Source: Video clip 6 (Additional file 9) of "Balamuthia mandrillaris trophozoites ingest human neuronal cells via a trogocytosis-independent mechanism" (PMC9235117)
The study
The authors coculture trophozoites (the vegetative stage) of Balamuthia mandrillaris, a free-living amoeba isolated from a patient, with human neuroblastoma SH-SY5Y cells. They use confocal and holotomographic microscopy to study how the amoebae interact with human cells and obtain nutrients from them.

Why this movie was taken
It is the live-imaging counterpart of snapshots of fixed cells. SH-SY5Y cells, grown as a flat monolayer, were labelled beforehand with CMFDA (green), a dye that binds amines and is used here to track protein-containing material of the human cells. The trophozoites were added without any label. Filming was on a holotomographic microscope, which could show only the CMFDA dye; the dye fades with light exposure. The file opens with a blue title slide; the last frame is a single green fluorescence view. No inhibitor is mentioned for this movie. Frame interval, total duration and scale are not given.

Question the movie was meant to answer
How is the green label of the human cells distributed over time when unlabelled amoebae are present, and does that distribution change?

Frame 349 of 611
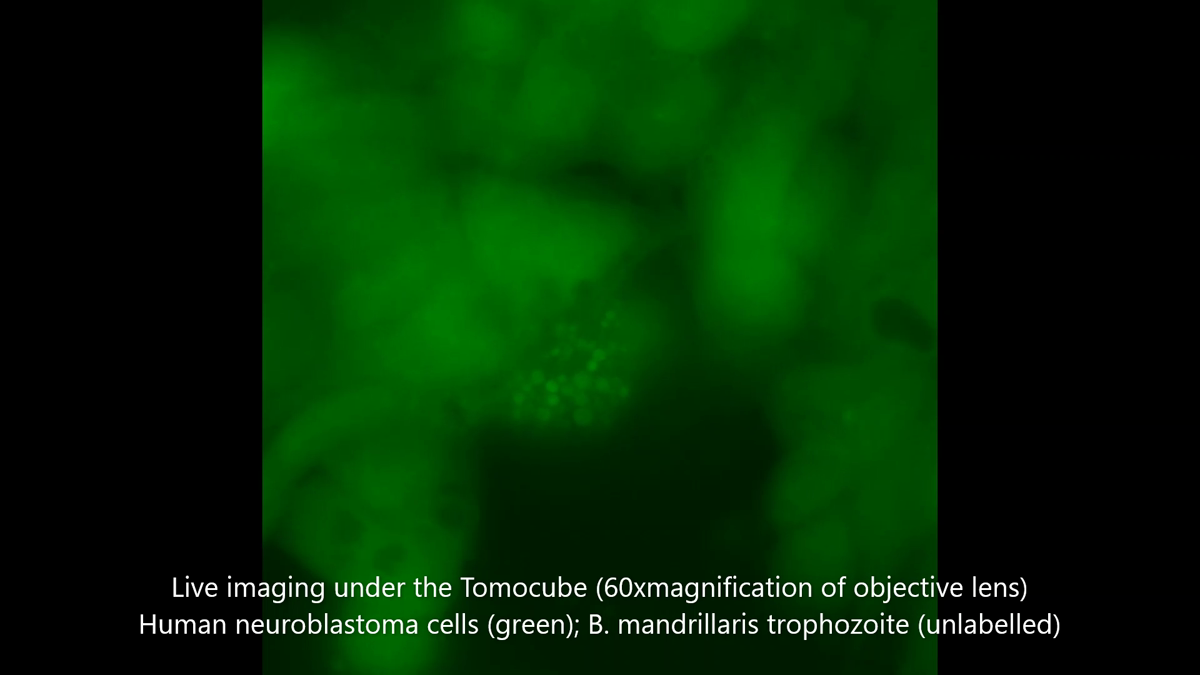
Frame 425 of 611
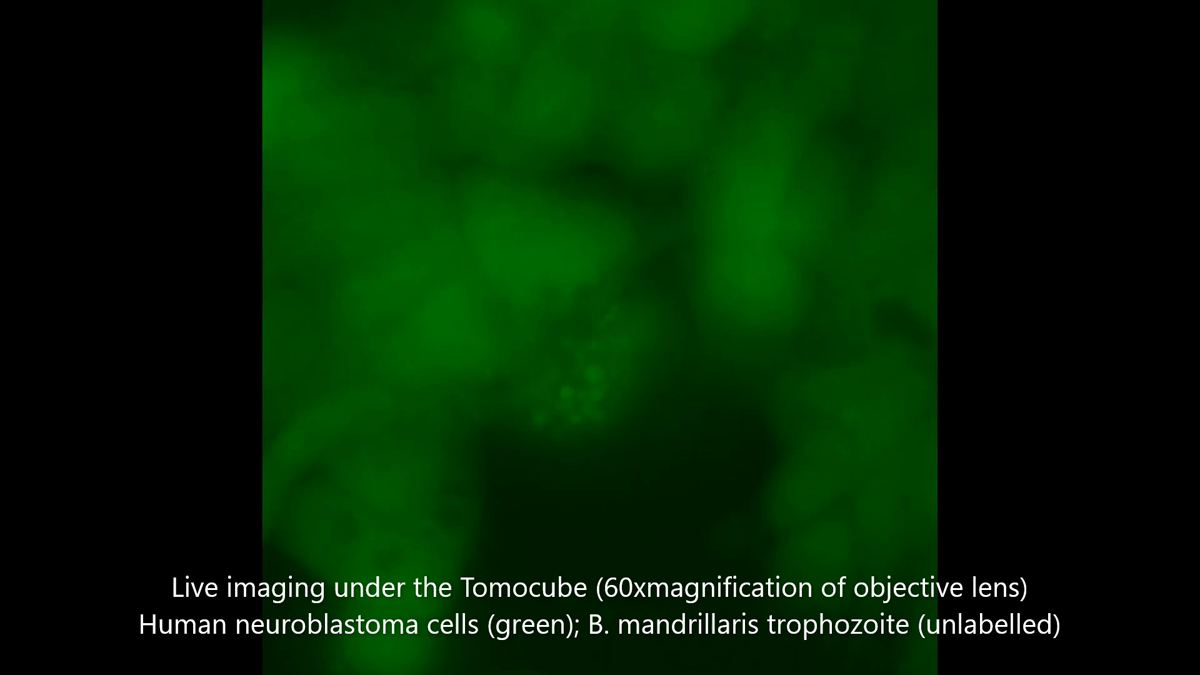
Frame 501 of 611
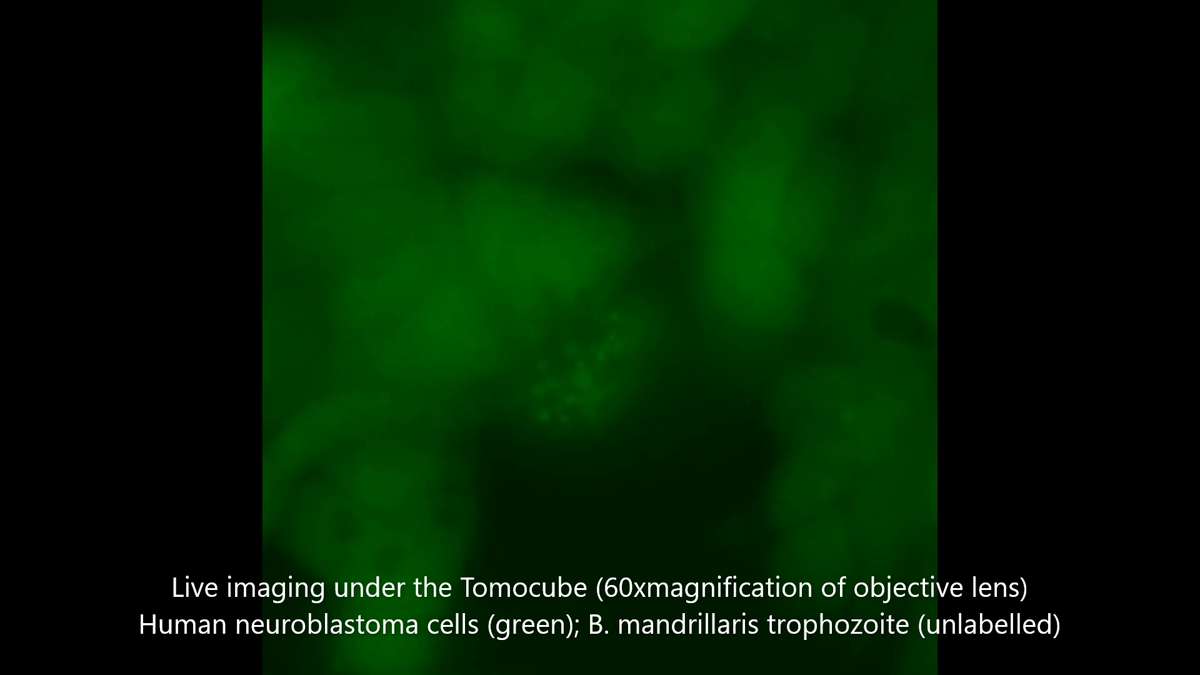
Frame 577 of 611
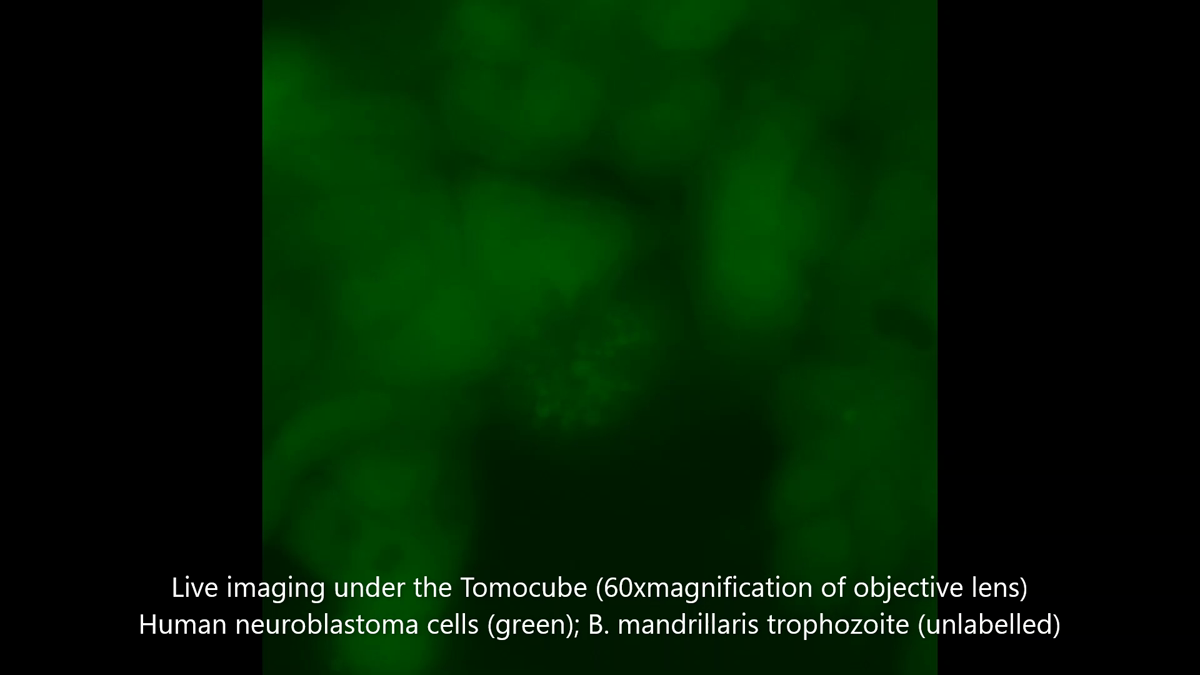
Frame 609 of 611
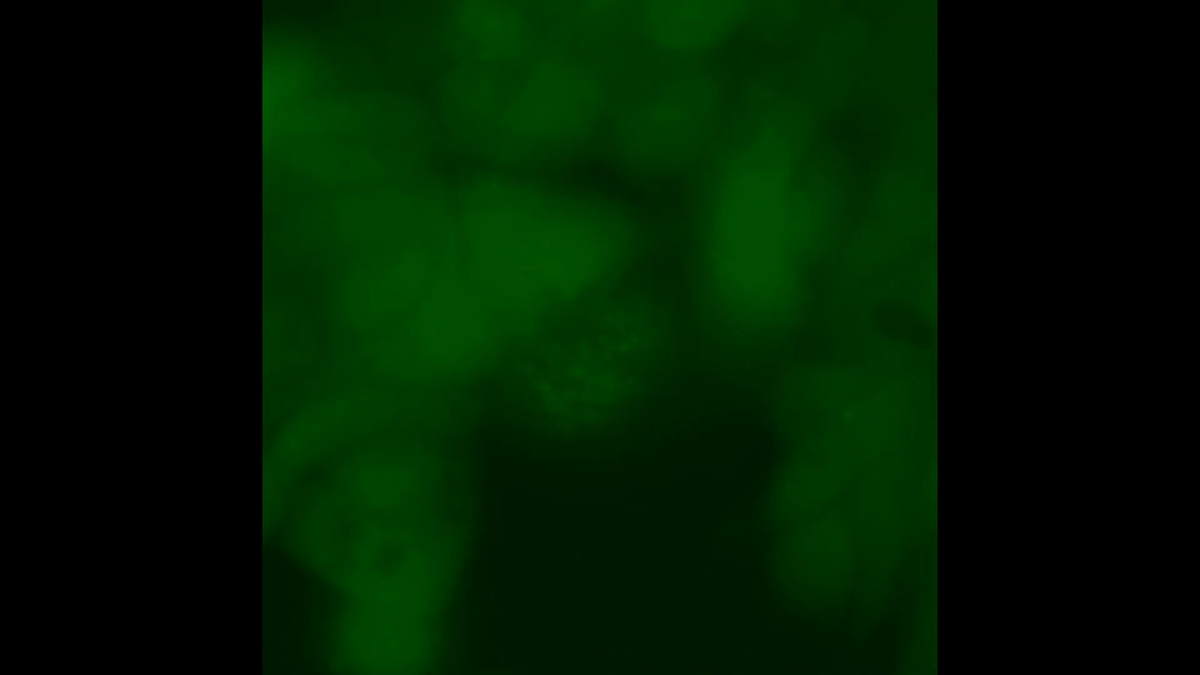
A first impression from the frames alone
Only the contact band loses human label beyond bleaching, leaving a dark cleft. Seen: the band starts continuous with the human cells, dims from about frame 320 by more than the general fade (nearly half beyond bleaching by the end, from the earlier notes), and becomes a dark cleft. Human cell bodies nearby fade like distant ones and keep their outlines. Inference: the band may be an amoeba pseudopod filled with human material that withdraws, a thin human margin being drained or pulled off, or a strand of human cytoplasm through which material had been passing. The conduit idea is the most interesting, because it would allow feeding without engulfing or visibly lysing a cell. No directional flow of label is seen.

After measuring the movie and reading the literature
Dark cleft forms as amoeba contents shift
In one filmed amoeba, a band of green human-derived label beside it darkens more than bleaching explains, but the band lies mostly on the amoeba's own tail base and darkens while the droplets inside the amoeba shift away, so a change in the amoeba's shape is a likelier cause than the draining of a human cell.

First, what cannot be shown: the movie has no amoeba or membrane marker and no photobleaching of the band, so its species and any flow of label are not directly tested. Everything concerns one amoeba in one movie.

The dimming is real. Corrected with distant human cells, the band is nearly steady to about frame 315, falls to 0.76 by frame 403 and to 0.66-0.67 at the end. None of 400 equal boxes on amoeba-free human areas falls below 0.932, and drift is under half a pixel. 'Nearly half' depends on background: a third with none subtracted, 58% if the empty gap is background. It is not confined to the band: the amoeba core loses 9% and adjacent human cells 5-6%.

Figure 4B of the source paper shows this field in transmitted light with the amoeba outlined. The droplet patch is the amoeba, and its tail runs left along the band. The first outline holds 2,747 of 3,732 strongly dimmed pixels (74%), against 59% of the surrounding area, and 61-83% if shifted by 5 px: support, not proof. In frames 319-403, when the band loses most, 10 of 10 left-lobe and 23 of 27 right-side droplet tracks move right, against 5 of 19 and 8 of 35 before. Peaks on human cells do not follow (3 of 8). Across ten windows, loss rate rises with droplet velocity (Pearson 0.75, p = 0.013), though Spearman is not significant (0.50, p = 0.14).

The best reading (about 68%) is that labelled contents leave the amoeba's tail base as its body shifts, close to the first reader's first option. A clean pull-back is not what is seen: dimming is synchronous along the band, with no sweeping edge, and the last outline still covers 2,296 of the 3,732 pixels. Emptying or thinning of a persisting neck fits better, but is inferred. Step-by-step correlation is absent and 13% of label in amoeba plus band is unaccounted for.

The human-margin rival (18%) survives because 26% of dimmed pixels lie outside the outline. The conduit idea (8%) is not supported: no front enters and amoeba label does not rise. Contact itself does not dim; the upper border keeps 0.92-0.98.

The nearest paper is the source: it reports droplet ingestion and pseudopods lengthening and shortening but not this loss. Entamoeba feeding tunnels (PMC5524646) resemble the conduit idea only. What is new is a measurement of an ordinary event.

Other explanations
Thin human margin pulled off, retracting or moving out of focus: 0.18. For: 26% of dimmed pixels lie outside the time-0 outline (up to 30 px), where species cannot be assigned in widefield; dimming is synchronous without a front. Against: 0 of 400 human boxes do the same; no drift; edge sharpness stable in 3 of 4 human areas, but falling to 0.77 at one distant dark body.

Human cytoplasm strand acting as a conduit: 0.08. For: the band starts continuous with human cells and empties; adjacent cells lose 5-6%, which could be a small drain. Against: no inward front; amoeba label does not rise (core 0.91, total 0.87); lost haze explains the 5-6% equally well.

Faster bleaching or digestion of label inside the amoeba: 0.04. For: total amoeba label falls 13%. Against: the band is nearly flat to about frame 315, then drops in one phase, while the core falls 9%.

Display, offset, drift or compression artefact: 0.02. Against: the loss survives every background model; 0 of 400 null boxes.

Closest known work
PMC9235117 (source, opened) is nearest: same field and amoeba; reports droplet ingestion and pseudopods lengthening and shortening. Left as new: the measured band loss and its timing with droplet movement, in one amoeba.

PMC9312303 (opened by keyword): same group; DiD amoebae round up within 4 min at CMFDA neurospheroids, human protein surrounded by amoeba signal. Differs: confocal, no band or cleft.

PMC5524646 (opened by keyword): live imaging of narrow tunnels as Entamoeba ingests CellTracker-labelled live CHO cells; nearest to the conduit idea. Differs: amoeba-membrane tunnels marked by GFP kinase, another genus; no such marker here.

PMC8616307 (review, opened by keyword): describes the same trogocytic tunnel.

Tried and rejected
Drift, display offset and general human-edge dimming do not explain the loss; focus was stable in 3 of 4 areas. A lagged cross-correlation of band change with droplet centroid gave nothing (|r| <= 0.22). Label conservation failed to show transfer (total 0.87). A sweeping retraction front was looked for and not found. Contact as such was rejected (upper edge 0.92-0.98). Outline position was varied by +/-10 px. Five searches found no closer match.

